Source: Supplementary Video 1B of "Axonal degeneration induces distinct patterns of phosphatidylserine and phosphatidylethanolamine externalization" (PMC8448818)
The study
The authors culture purified retinal ganglion cells from postnatal (P2-P7) rats, raise intracellular calcium with calcium ionophores to induce axonal degeneration, and use live fluorescent probes to follow two membrane phospholipids, phosphatidylserine (PS) and phosphatidylethanolamine (PE), at the outer face of the cell membrane.

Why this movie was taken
It is one of three videos (1A-C) showing an example of a single cell in the DIC, GFP and Cy5 channels respectively. This is the GFP channel only, shown in green: duramycin-GFP, which binds PE exposed on the cell surface. The PS probe (annexin A5, Cy5 channel) and the DIC view are not shown here. The cell is treated with 12 µM ionomycin. The printed clock gives minutes relative to ionomycin addition, from -20 to 100 min; with 7 frames this suggests about 20 min per frame, though the interval is not stated. Single panel; no scale bar in the frames seen. The paper notes that the background in this channel is bright and uneven.

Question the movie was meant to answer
Does the surface PE signal of the cell change after ionomycin is added, and if so when and where?

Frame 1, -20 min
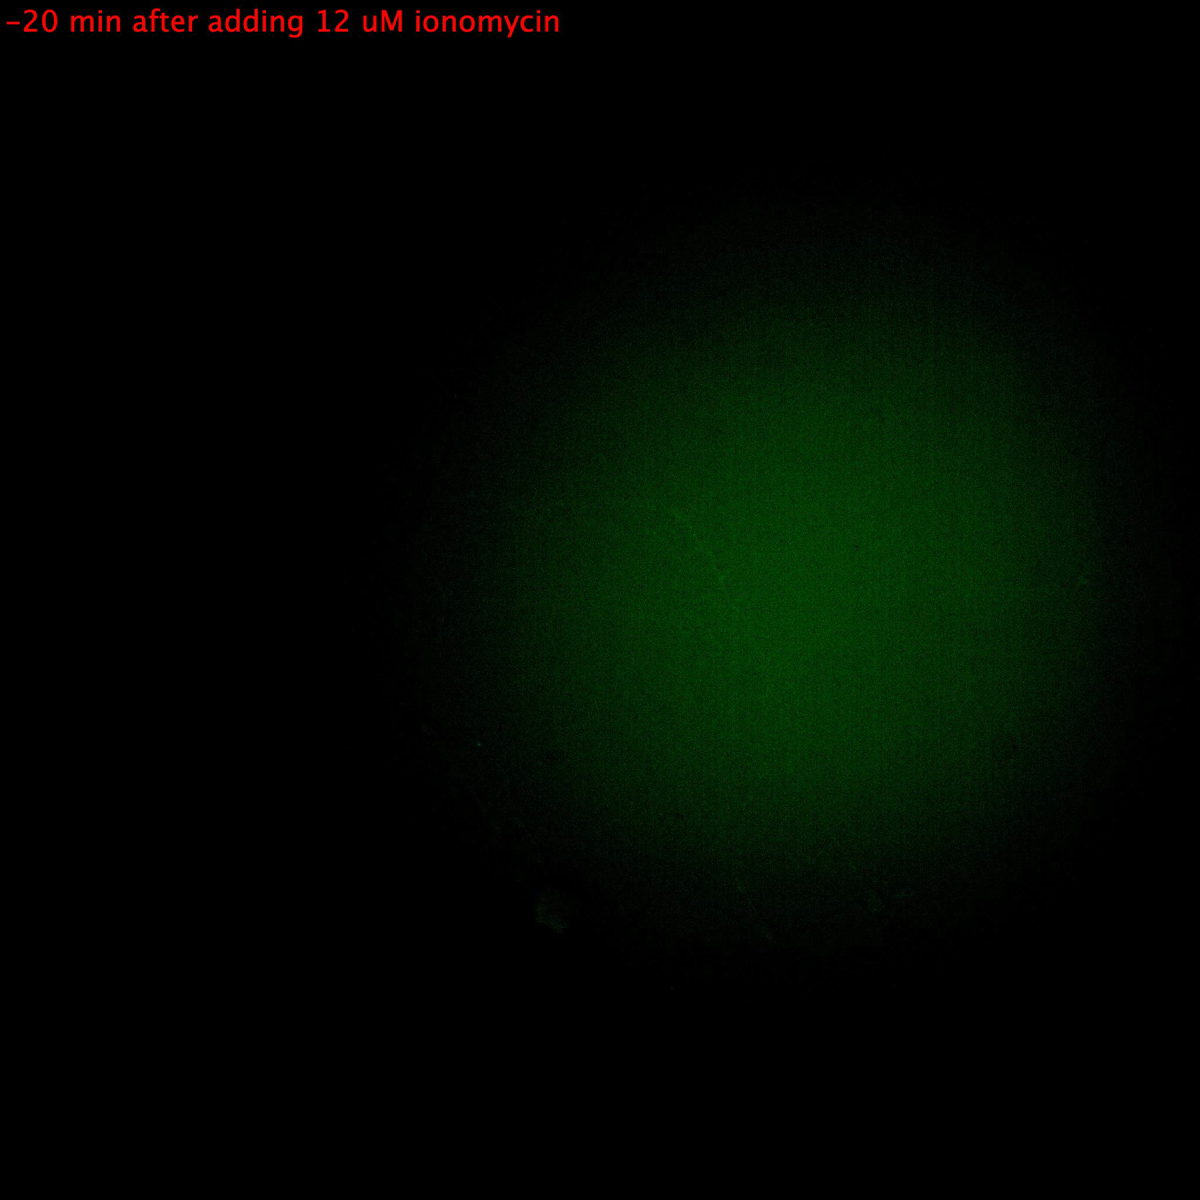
The retinal ganglion cell still keeps most of its phosphatidylethanolamine (PE) hidden, as expected of a healthy neuron 20 minutes before ionomycin. In other cells, ATP-driven flippases continually return PE and phosphatidylserine to the inner leaflet of the plasma membrane, while scramblases, which let lipids cross in both directions, stay mostly inactive. Duramycin-GFP in the medium binds the PE headgroup and should reach only PE on the outer face, unless the membrane becomes leaky.

Ionomycin will carry calcium into the cell. High calcium can open scramblases such as TMEM16F, remove the flippase ATP11C from the cell surface (PMC5680300) and activate calpains that cut the axonal cytoskeleton. The experiment therefore asks whether calcium overload exposes PE, and whether this begins in the axon, the soma or both.

At baseline, duramycin-GFP only faintly marks the soma, as a dim rounded patch, and the long arching neurite, probably the axon. The companion DIC video places both and shows the cell intact: smooth, continuous neurites end in spread growth cones. The weak labelling could be slight PE exposure or nonspecific binding. The broad central glow follows no cell outline, so it is uneven background, and it could hide more weak labelling.

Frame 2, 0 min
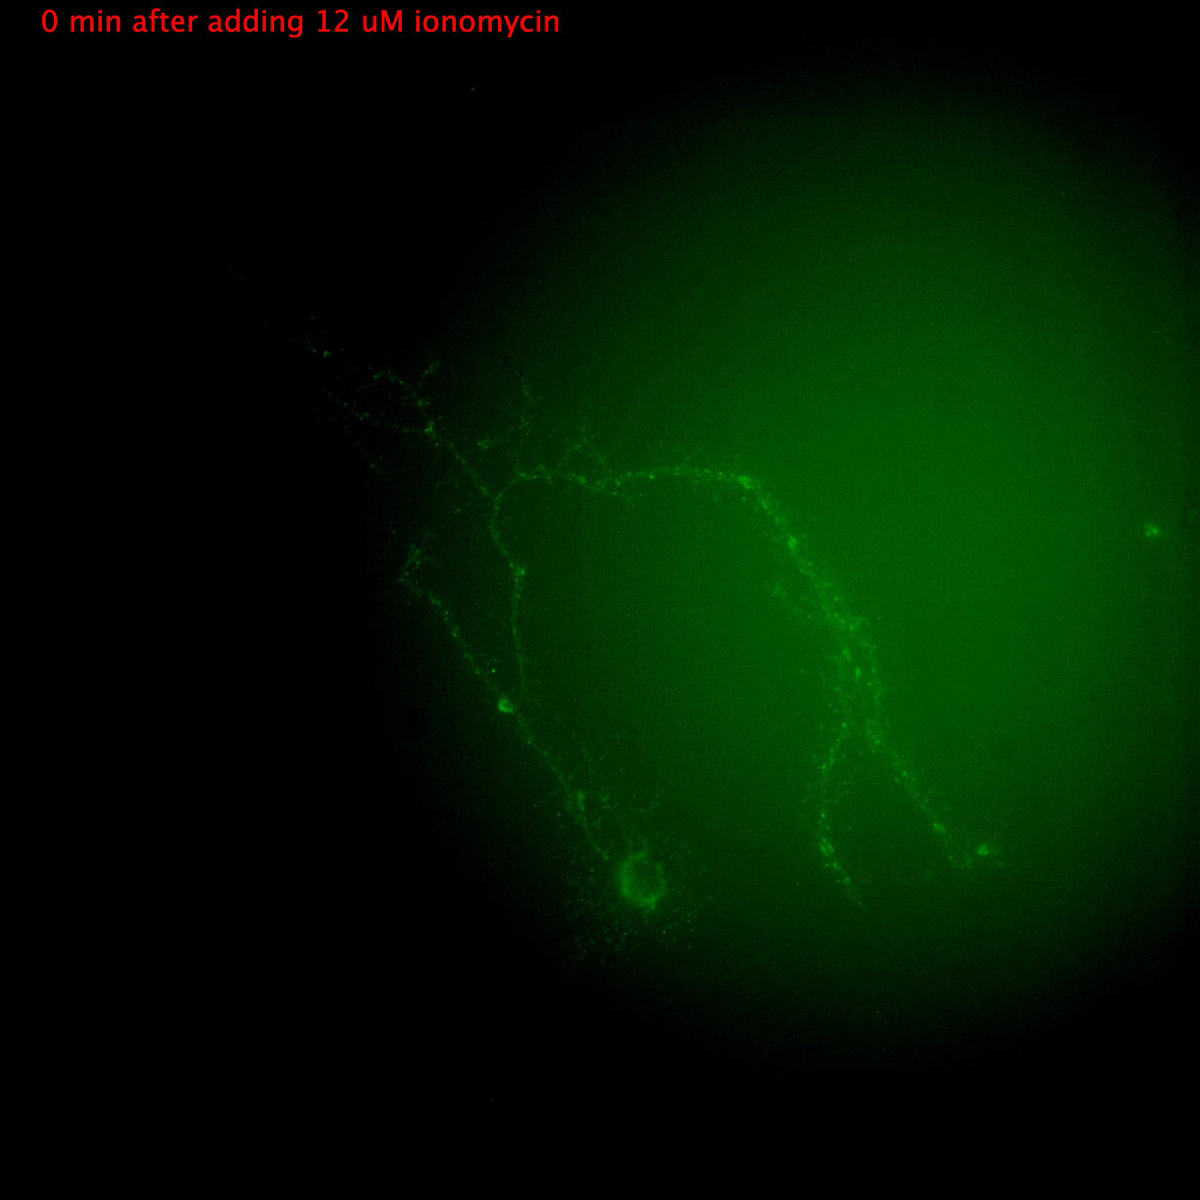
The neuron now binds much more duramycin-GFP over its soma and neurites, suggesting more accessible PE on the outer face, and it is already showing injury. Labelling follows the branching processes as separate puncta, with brighter spots at some swellings and branch points, and outlines the soma as a rim. That pattern fits surface binding better than probe filling a leaky cell. In the companion DIC video the spread growth cones have rounded into bulbs and small swellings have begun, although the shafts remain continuous. Annexin A5 labelling of phosphatidylserine has risen too.

The clock reads zero, so how long calcium had to act is unknown. Either this frame was taken some minutes after ionomycin went in, enough for scramblases to open, or handling or the probes stressed the cell first; the field also moved between these frames. Slow probe accumulation probably contributes: a small particle away from the neuron, unlabelled before, now binds duramycin as well. Cinnamycin-family peptides like duramycin can themselves draw PE outward in model membranes. Sharper focus and a changed display exaggerate the rise.

Fine puncta beside the neurites and around the soma may be thin protrusions, shed vesicles or membrane left on the substrate.

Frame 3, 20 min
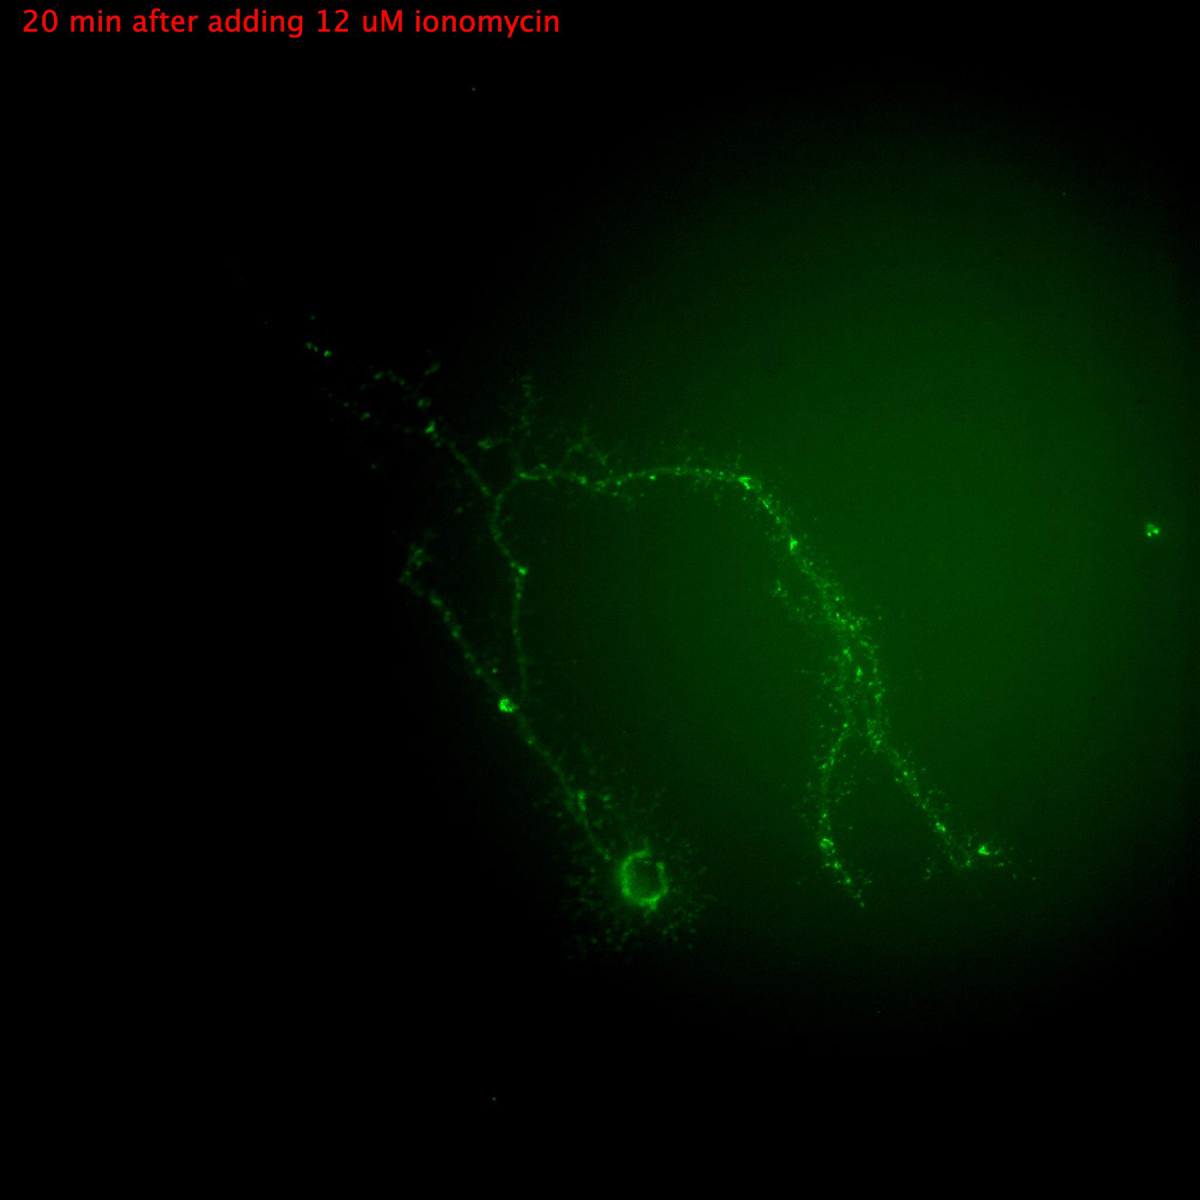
The neuron's axon is now visibly degenerating while duramycin-GFP labelling of soma and neurites strengthens. In the companion DIC video the smooth distal shafts have turned into strings of beads, with round spheroids along them and at their tips. Calcium probably drives this by activating calpain and loosening the actin cortex; in other axons, calcium-rich spheroids precede fragmentation (PMC7508847).

The duramycin signal over background rises about 1.5- to 1.8-fold on neurites and soma while the background falls, so added haze can't explain it. Yet the isolated particle away from the neuron brightens about 1.6-fold, so most of the gain is probably continued probe binding, display or focus. Only the soma exceeds the particle, slightly, and neither compartment clearly leads. Calcium entry may still have opened scramblases: in HeLa cells ionomycin moves a PE analogue outward within minutes (PMC12595458). The soma interior stays darker than its rim, arguing against the probe flooding through a ruptured membrane.

The labelled track keeps its course and length in this channel, but it marks membrane on the substrate, not an intact shaft. PE labelling therefore does not clearly precede structural damage here; the two overlap. Puncta flanking the distal branches could be small blebs, shed vesicles or fine protrusions now better resolved.

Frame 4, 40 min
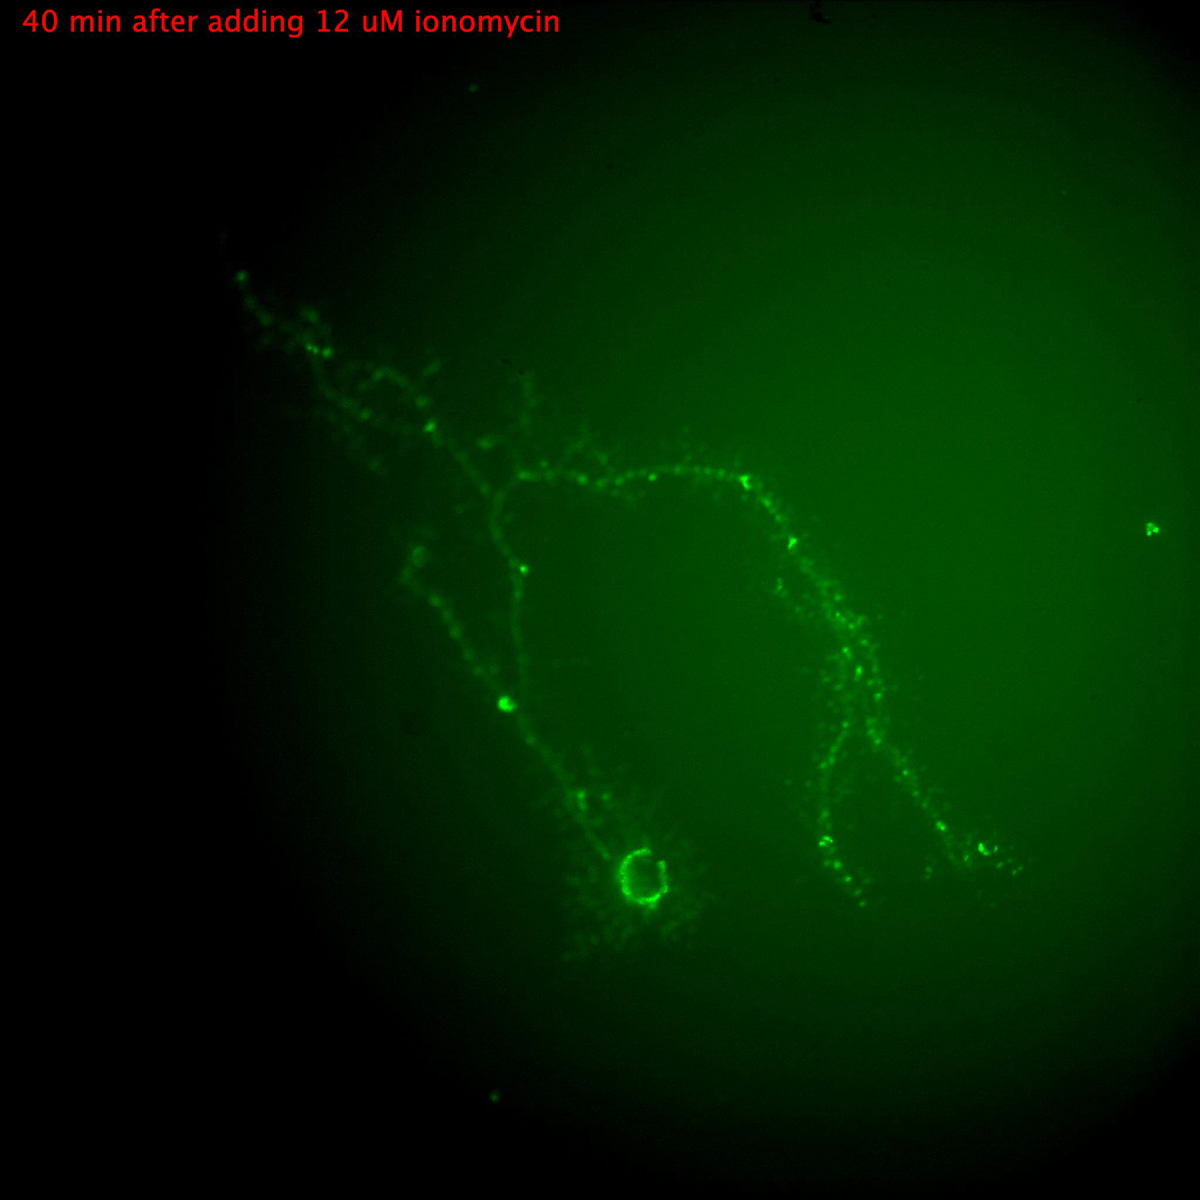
The neuron's distal axon has broken up by 40 minutes into ionomycin, while its duramycin labelling persists with no established further rise. The companion DIC video shows the distal branches as rows of separate beads and round spheroids, the largest at a former growth cone; the soma and the neurites nearest it hold together better. Loss of the axonal cytoskeleton under high calcium probably lets the tube pinch into spheres.

Duramycin-GFP misses much of this. It still marks a punctate track and the old growth-cone outline, but draws no clear ring around that largest spheroid, whereas annexin A5 rings it. The spheroid membrane may expose phosphatidylserine more than PE, or duramycin may reach or bind it poorly.

The background lifts almost evenly and blurs, so the nearly continuous far distal branch in this channel is better visibility rather than outgrowth; several of its puncta were already faintly present. Signal over background barely changes on most neurites and on the isolated particle.

The soma rim is crisper while the fine halo around it blurs, as expected if focus rose toward the cell's equator; the halo therefore probably lies near the substrate. The dark soma interior still argues against gross membrane rupture. Rounder duramycin beads on the soma-side branches are partly defocus, although DIC confirms real swellings along those branches.

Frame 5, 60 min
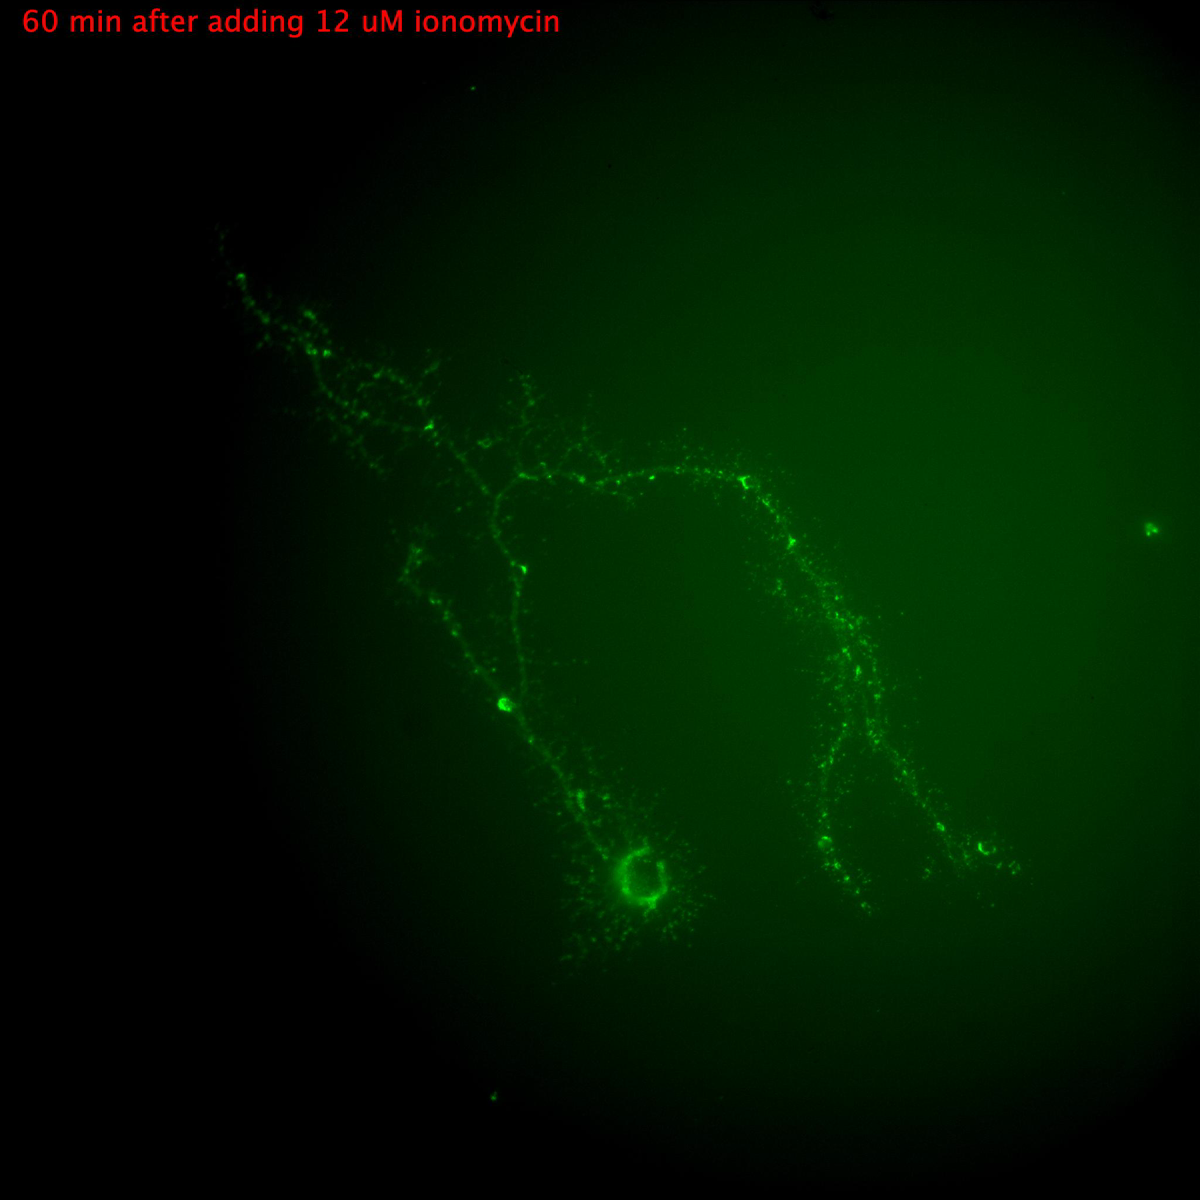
The neuron's degeneration spreads to its soma-side neurites by an hour into ionomycin, while duramycin-GFP labelling shows no clear new rise. In the companion DIC video a round swelling has appeared on the neurite near the soma, and the distal axon remains a trail of separate beads and spheroids. Annexin A5 now rings spheroids along the arching neurite and brightens the soma-side branches, so phosphatidylserine labelling is still growing where PE labelling is not. The soma itself stays rounded and attached.

Focus has probably dropped back to the substrate: the soma rim blurs while the halo around it sharpens into separate specks, supporting the idea that the halo lies low. Rounder duramycin beads seen earlier resolve into small puncta, so defocus explains their outlines in this channel, even though DIC shows that true spheroids exist beside them.

Many fine puncta lie beside the distal branches, detached from the shaft in this channel. About four-fifths of the brightest ones around the soma, and over half of those along the axon, match positions already labelled at 0 min, so they are not mostly new. They could be membrane on thin adhesive protrusions or vesicles stuck to the substrate. The labelled track stays in place because this material is anchored; it cannot show that the axon inside is intact, and DIC shows that it is not.

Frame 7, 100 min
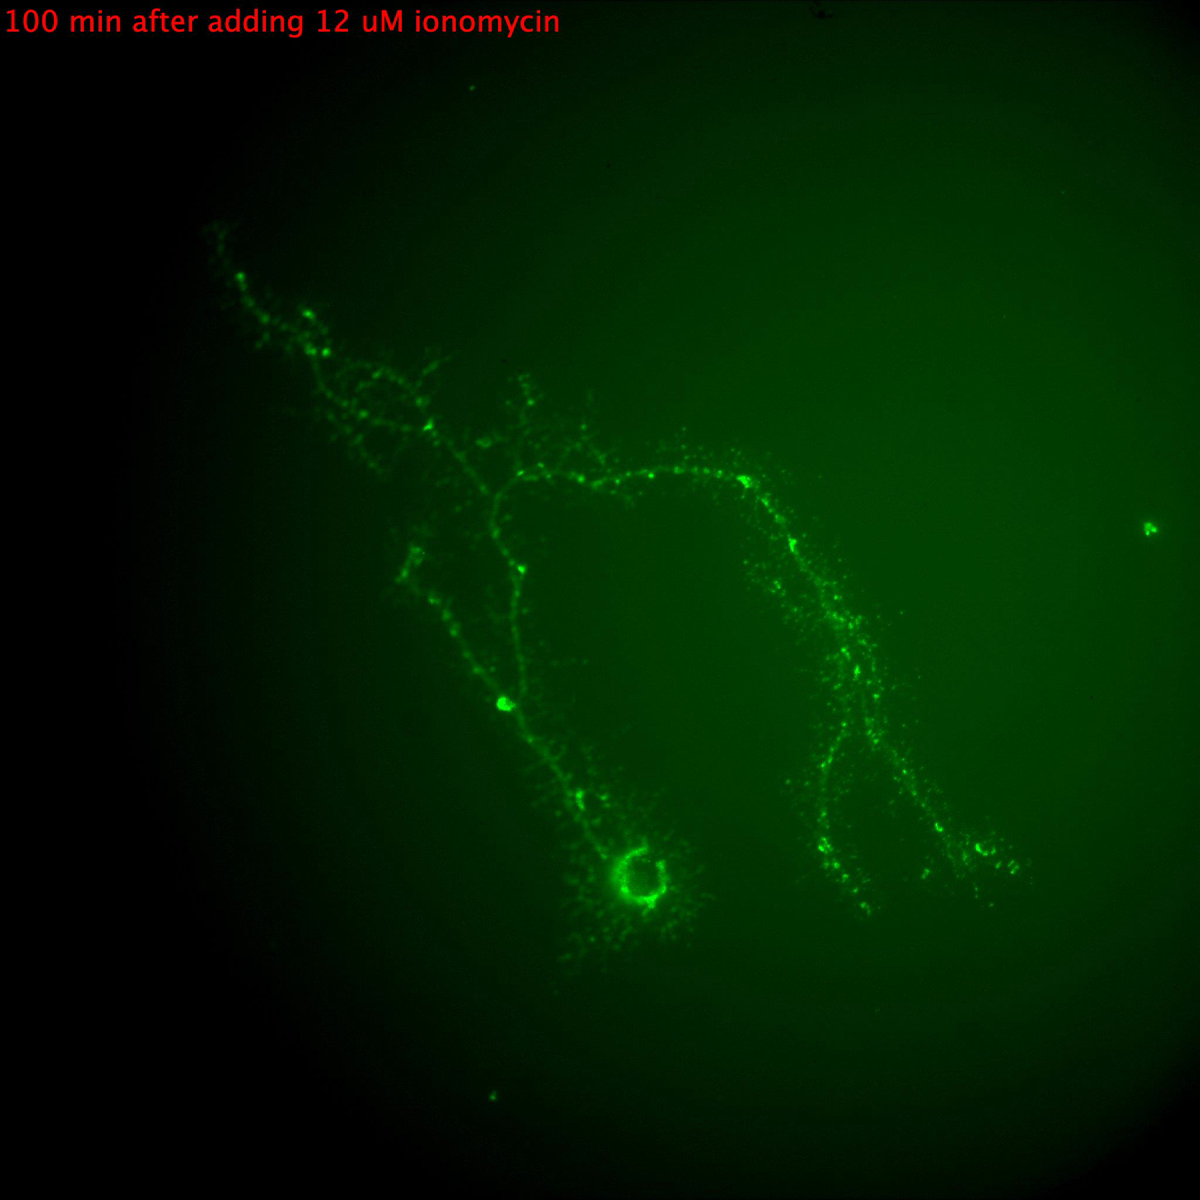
The neuron is largely degenerated along its axon 100 minutes into ionomycin, yet its surface PE labelling has gained little or nothing beyond the probe's general brightening. In the companion DIC video a spheroid on the arching axon has collapsed to a dense remnant and the large one at the distal tip has turned granular. In other axons, calcium-loaded spheroids rupture before the axon disassembles (PMC7508847), and that may be happening here. Annexin A5 now strongly marks the tip spheroid and most beads.

Duramycin-GFP over soma and neurites brightens at 80 min, by about 1.6-fold, then falls back by 100 min to about 1.3-fold above 60 min. The isolated particle follows nearly the same course, so display, focus or probe explains most of this excursion; any gain specific to the cell is at most about 15%. A plateau could mean that lipid scrambling has reached a balance, or that probe binding is saturated or limited.

Puncta beside the distal branches largely hold their positions, about 80% matching those at 60 min, which argues against freely drifting vesicles. The soma halo includes short radial streaks, favouring thin adherent protrusions, although vesicles stuck to the substrate remain possible.

The soma interior stays darker than its rim. The persistent PE-labelled track now outlines membrane left where the arbor lay, so it hides the collapse that DIC reveals. Ionomycin's share of the labelling stays unresolved without an untreated control.

